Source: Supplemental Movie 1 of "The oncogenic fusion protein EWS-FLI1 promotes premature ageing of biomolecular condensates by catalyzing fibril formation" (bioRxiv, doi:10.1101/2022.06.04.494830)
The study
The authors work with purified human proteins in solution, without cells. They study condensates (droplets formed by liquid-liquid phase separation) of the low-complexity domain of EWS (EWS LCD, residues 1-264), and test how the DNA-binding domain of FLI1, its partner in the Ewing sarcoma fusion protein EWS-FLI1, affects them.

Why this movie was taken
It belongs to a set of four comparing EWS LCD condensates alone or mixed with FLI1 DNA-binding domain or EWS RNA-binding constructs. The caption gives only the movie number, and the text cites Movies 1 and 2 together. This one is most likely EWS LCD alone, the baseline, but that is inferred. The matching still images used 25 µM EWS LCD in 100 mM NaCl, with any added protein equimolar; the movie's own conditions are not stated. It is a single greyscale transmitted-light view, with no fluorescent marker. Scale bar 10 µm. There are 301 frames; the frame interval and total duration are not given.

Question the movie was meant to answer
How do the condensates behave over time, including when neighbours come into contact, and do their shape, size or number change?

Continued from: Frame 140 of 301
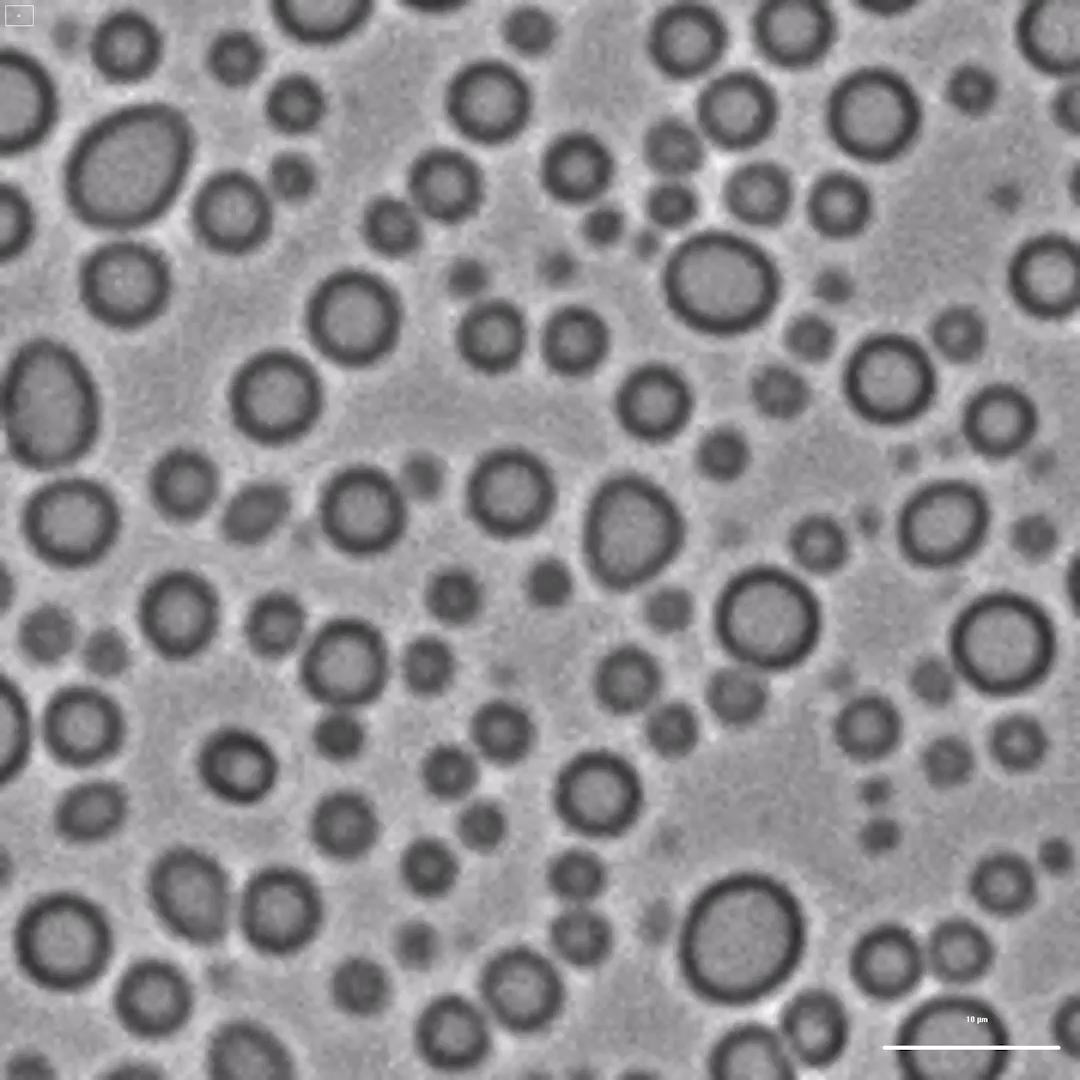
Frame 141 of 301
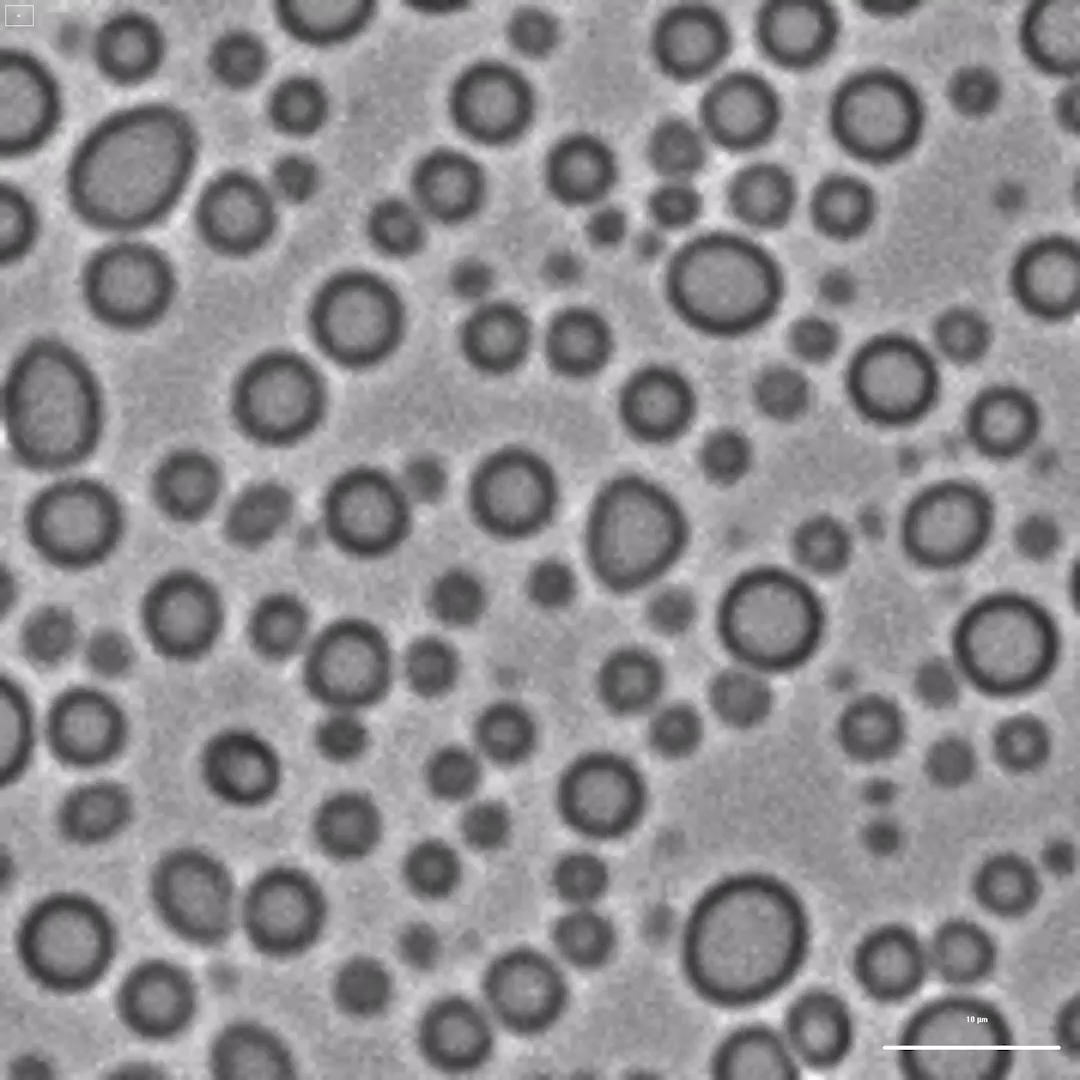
The EWS condensates do nothing new in this single-frame step: none fuses, divides, grows or shrinks. Nearly all shift together by about 0.2 µm, pinned ovals and small droplets alike, with their spacing preserved. That common motion points to the sample or stage moving rather than to diffusion or attraction between droplets.

The host that the bright-centred body has slid onto still has one outline, with an off-centre bright patch and a thicker dark rim on the opposite side. A fully merged, relaxed droplet should look symmetric, so the lingering asymmetry again leans toward a second droplet stacked on the host, though one frame cannot exclude unfinished relaxation after fusion. The small droplet just below a larger neighbour, the product of the latest merger, also remains distinct despite near-contact, consistent with the earlier view that joining, rather than rounding, is the slow step.

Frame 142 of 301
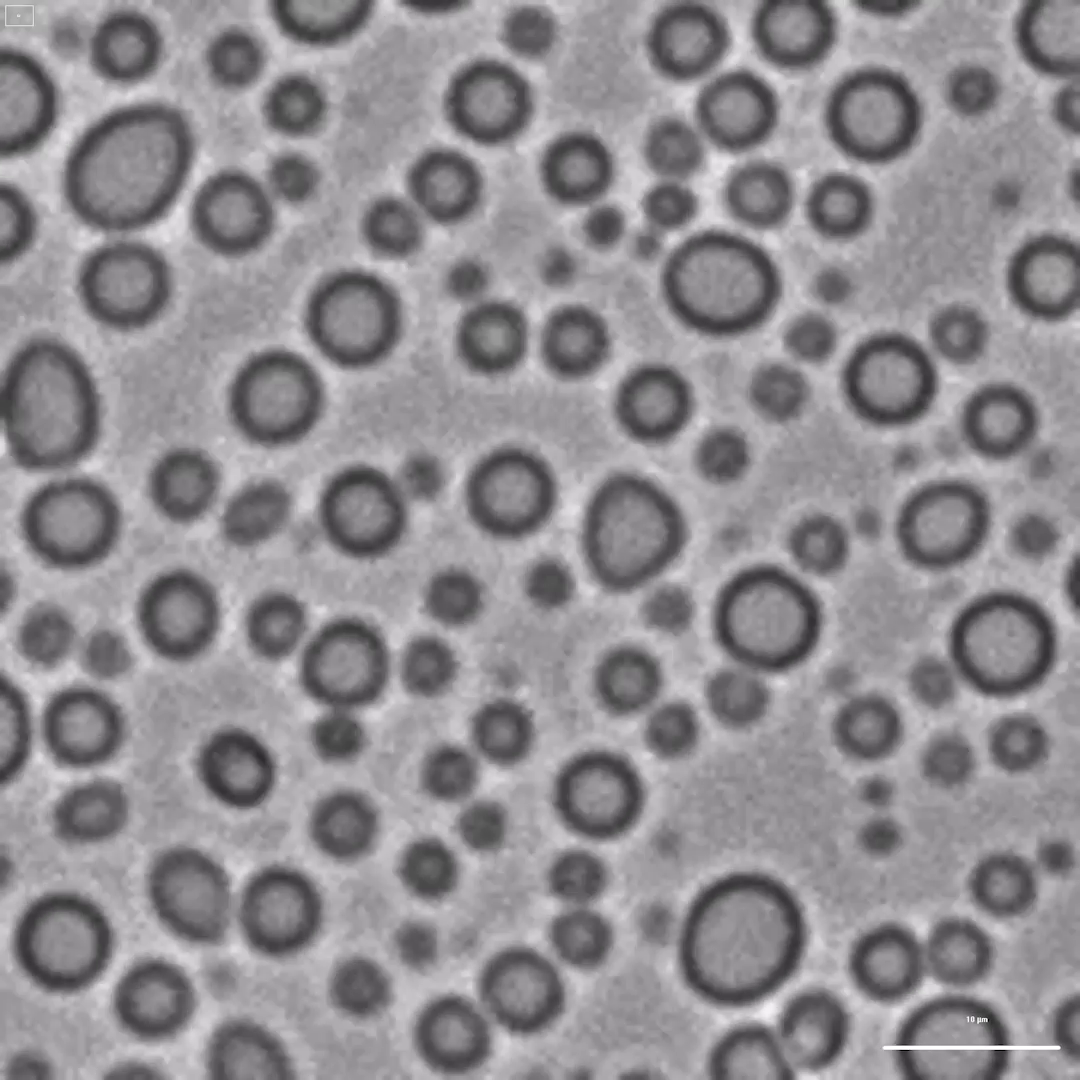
The EWS condensates again show no fusion, division or change in size over this single-frame step. Nearly all of them move together by roughly 0.2 µm, this time straight back along the line of the previous shift, so they return to where they were two frames earlier with the gaps between close neighbours preserved. Droplets of very different sizes would not diffuse in unison, and a steady flow would not reverse, so this looks like vibration of the sample or stage. It also means the shift says nothing about attraction between condensates.

The large oval and egg-shaped droplets carry their unrelaxed outlines along with the rest, as expected if they are held to glass that is itself moving. The host carrying the bright-centred body keeps a single, slightly elongated outline and uneven interior. Stacking therefore remains somewhat more likely than a completed merger, but one more frame cannot settle it.

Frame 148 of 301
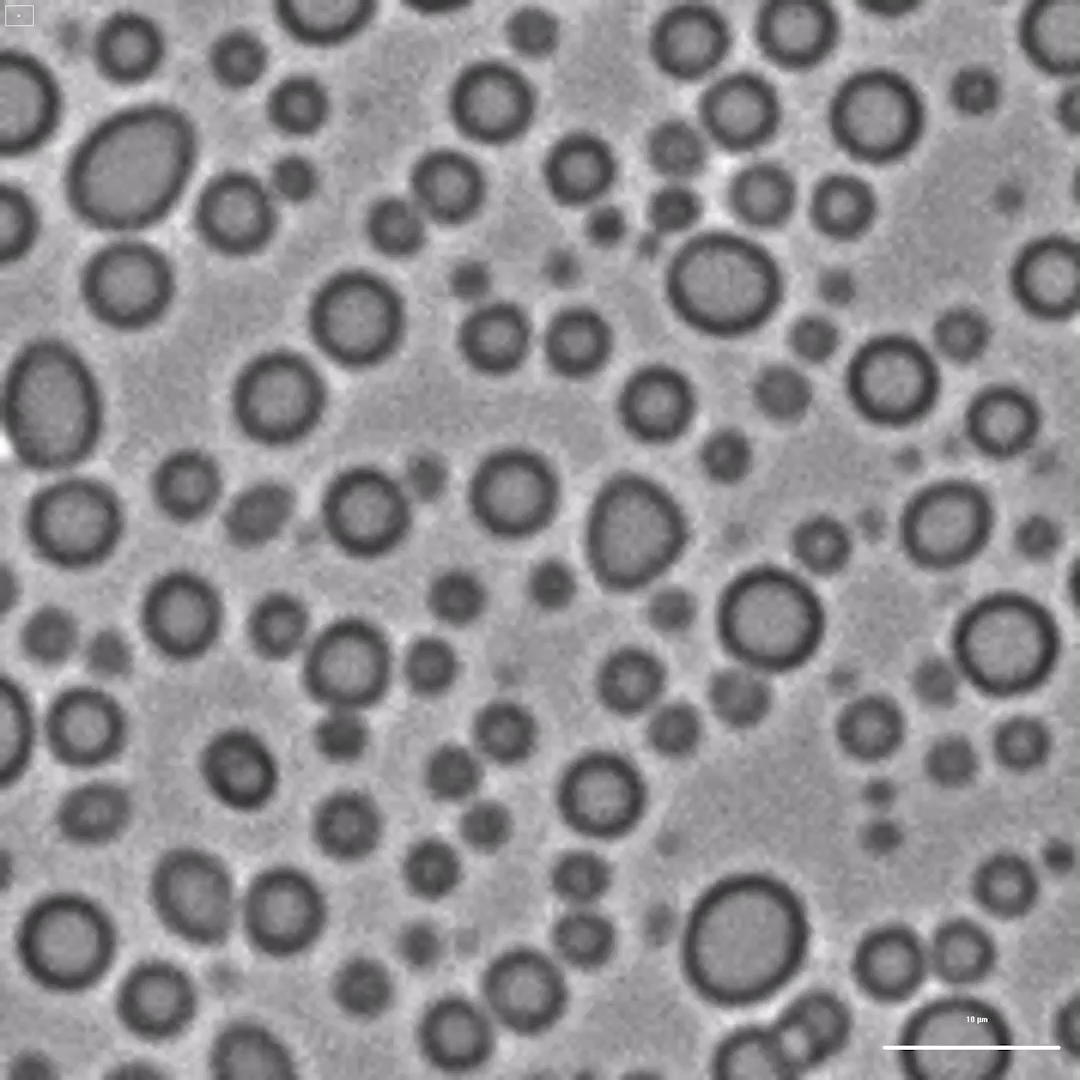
At least two pairs of EWS condensates that share an outline are probably still separate droplets, one riding on the other. At the field's lower edge, a bright-centred body with its own small outline re-emerges in the gap between two larger droplets, after lying over one of them. A merged liquid droplet would not be expected to release its partner spontaneously, so the earlier overlap was not fusion.

The isolated host makes the same point. Its bright patch and thick rim keep shifting, and its outline becomes nearly round, then elongates again. Surface tension would steadily round a merged drop, so a small droplet wandering over the host by Brownian motion explains this better. Each upper droplet probably acts as a lens, and a buffer film probably keeps the pair apart. A further bright body shows at the left border, against the lower flank of the large oval there, and may be another such rider.

The settled condensates, ovals included, neither fuse nor change size, so joining remains the slow step.

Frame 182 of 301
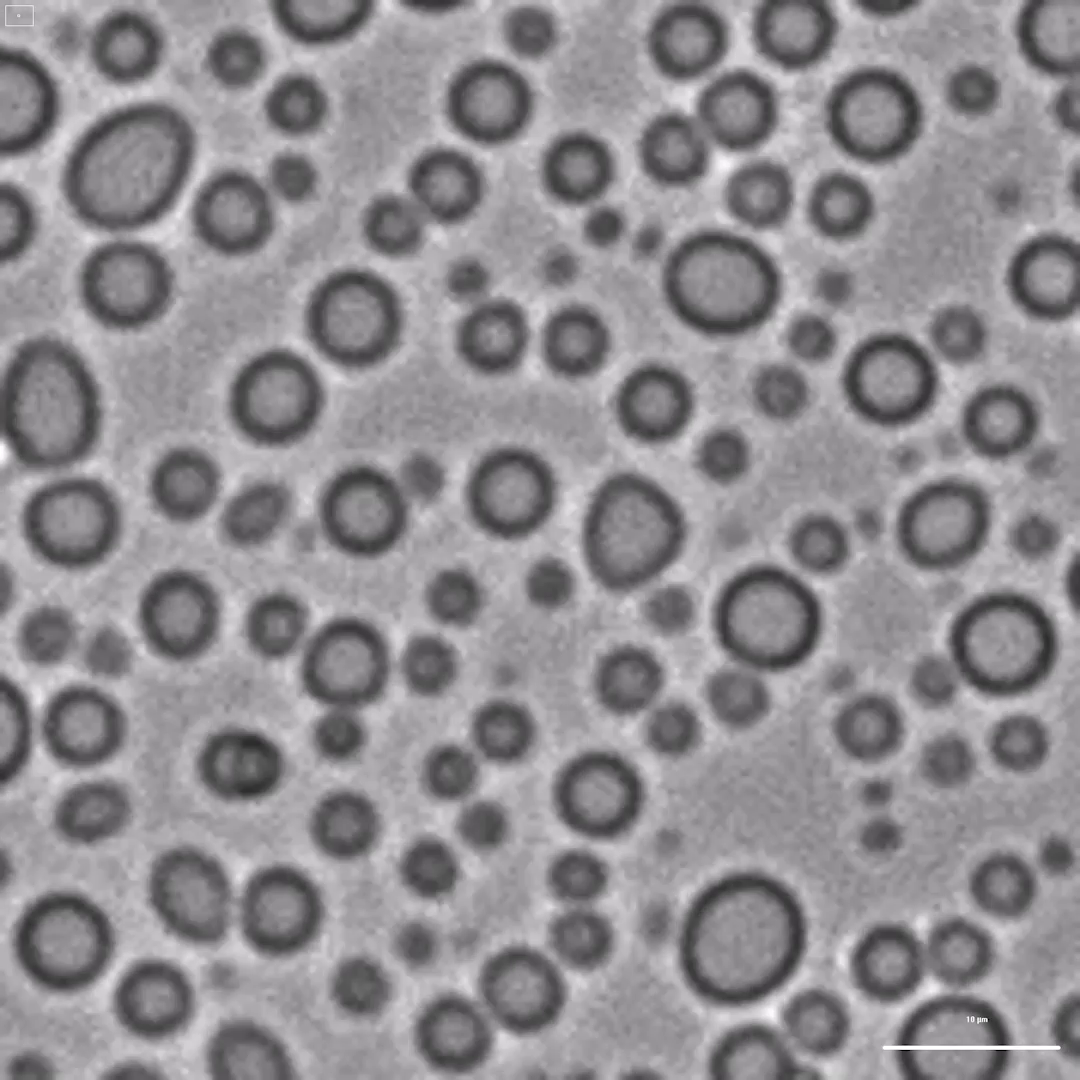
The EWS condensates fuse again. In the upper cluster, the mobile droplet that had come down beside its small neighbour stays in contact with it, still distinct, for most of the interval. Between frames 179 and 180 the two are replaced by one round droplet with a stronger rim. Its diameter, about 3.9 µm, is close to what parents of roughly 3.1 and 2.6 µm should give by adding their volumes. The product sits where the upper partner was rather than midway, so that partner was probably anchored to the glass and drew the mobile one in. Long contact followed by fast rounding again suggests that film rupture limits fusion.

Elsewhere riders come and go without joining. On the large oval near the left border, the bright body moves over the interior, then slips off its lower flank again, leaving the oval unchanged. The isolated host's rider projects to one side, centres as a single thick-rimmed circle, then shows two overlapping outlines again, which strongly supports stacking. At the lower edge, the bright-centred body leaves the gap; a dark sliver at the field's border suggests it slid away, though absorption cannot be excluded. Pinned ovals persist.

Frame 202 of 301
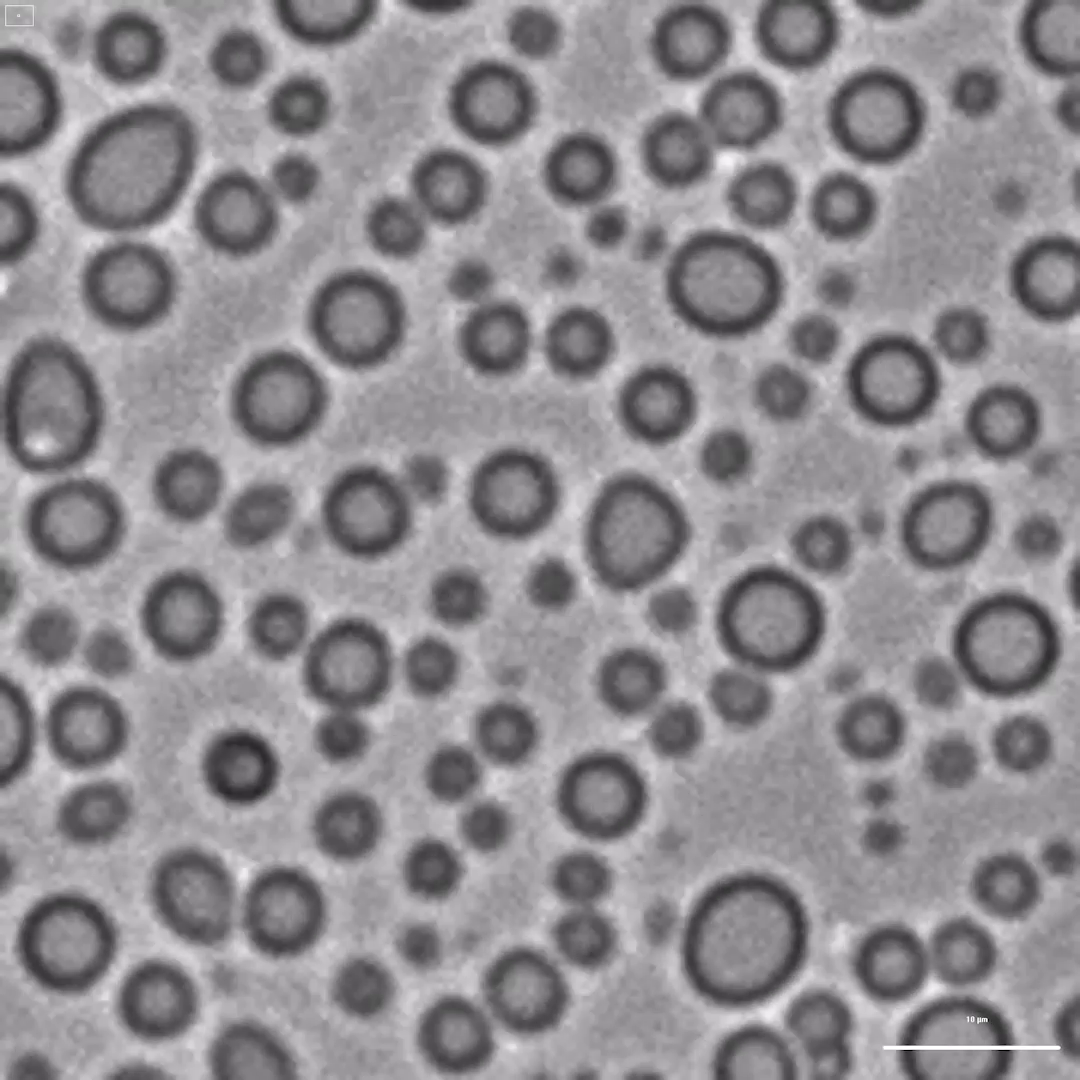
The EWS condensates keep stacking without merging. On the isolated host, the rider centres into one thick-rimmed circle, slips off-centre so that the pair elongates along a different axis, then centres again. A fused liquid drop should stay round, so the present circle probably means alignment rather than fusion, although a merger just completed would look similar until the asymmetry returns.

At the lower edge, the bright-centred body is back in the gap with its own outline. That makes my earlier alternative of absorption unlikely: it probably wandered out of view and returned.

On the large oval near the field's left border, the rider returns for a second visit. A bright spot beside the oval's lower flank gives way to a smudged rim, then to a bright spot inside the outline, consistent with a small droplet climbing back over it by Brownian motion. The oval keeps its shape and size through both visits. With no clear fusion among settled neighbours either, joining remains the slow step.

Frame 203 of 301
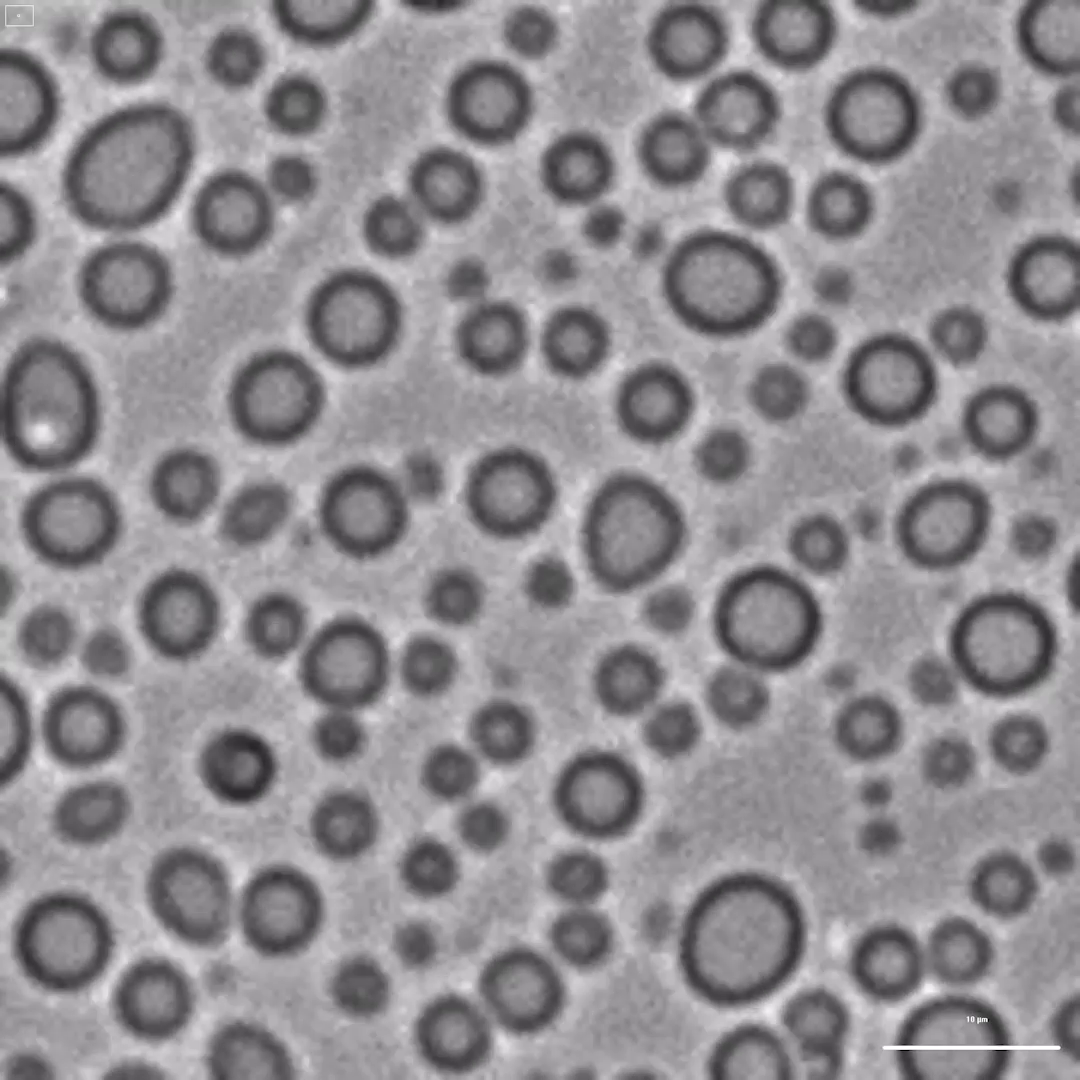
The EWS condensates show no fusion, division or size change in this single-frame step, but two suspected riders keep moving relative to their hosts. The isolated host, which looked like one thick-rimmed circle, is uneven again: its bright patch sits off-centre and its rim is thicker on the opposite side. I had said a just-completed merger would look the same until asymmetry returned; its return favours two stacked droplets that had briefly aligned.

On the large oval near the field's left border, the bright spot moves roughly 0.8 µm further inside the outline, while the oval keeps its shape. This fits a small unfused droplet diffusing over a pinned one, with the spot probably being light it focuses, although height and focus could contribute.

The other droplets shift together by about 0.2 µm with their spacing preserved, so this again looks like movement of the sample or stage rather than attraction.

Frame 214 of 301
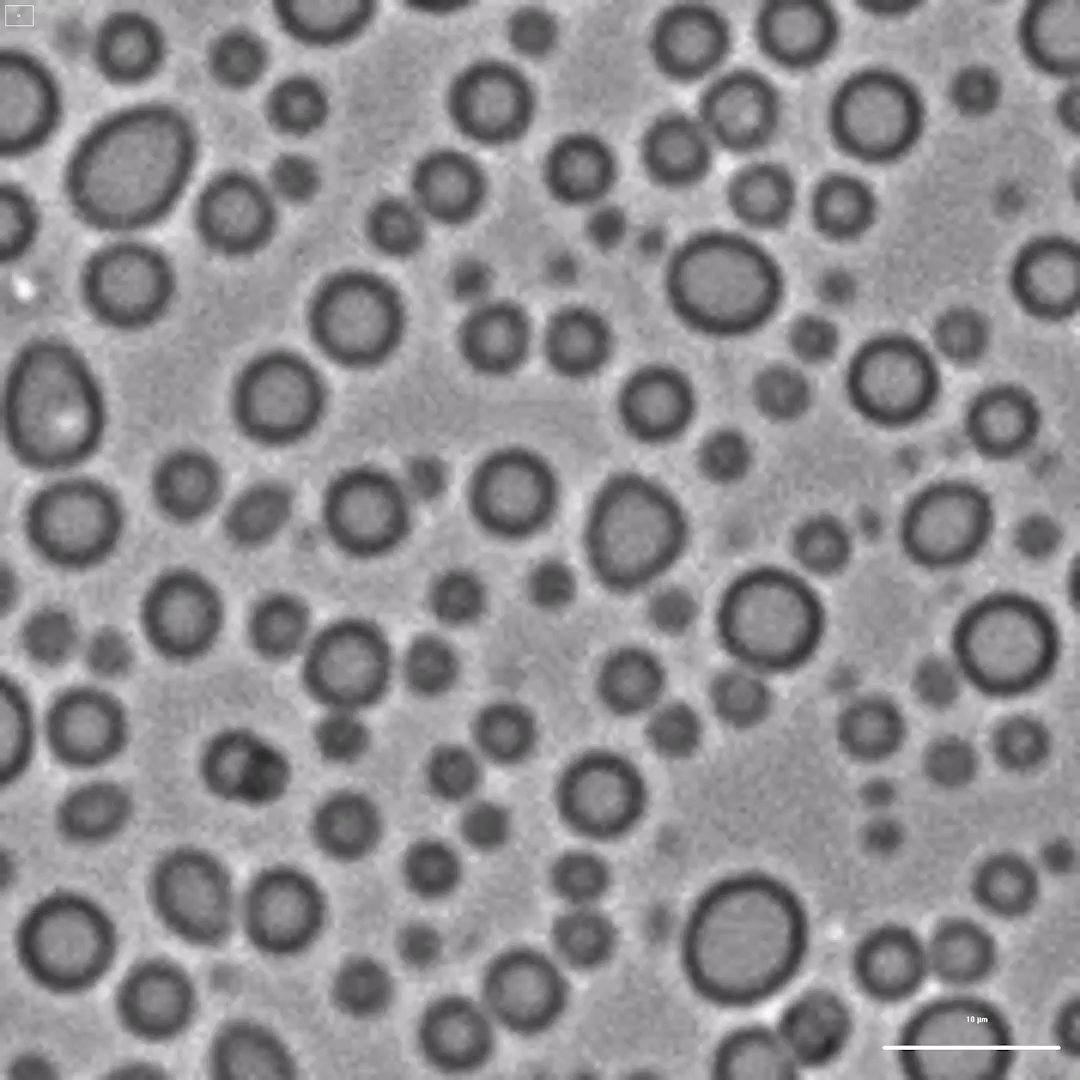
The EWS condensates stay in close association without joining, and the isolated pair now shows this most plainly. Its rider slides off the aligned position, partly returns, then projects clearly to one side, so two overlapping outlines are visible while the host stays in place. A relaxing liquid merger should become steadily rounder, so this strengthens the case for a small, unfused droplet diffusing over a pinned one, probably with a buffer film or other barrier between them.

At the lower edge, the bright-centred body leaves the gap and climbs back over the adjacent droplet, which gains a darker, uneven outline; both outlines can still be traced, so I read this as overlap, not fusion. On the large oval, the bright spot wanders to the rim, smudging it, then returns inside, which fits a reversible Brownian path. In the upper cluster, one settled droplet also turns uneven, with a shifting pale patch inside, perhaps under another small rider.

Settled neighbours keep their sizes and shapes, so joining remains the slow step.

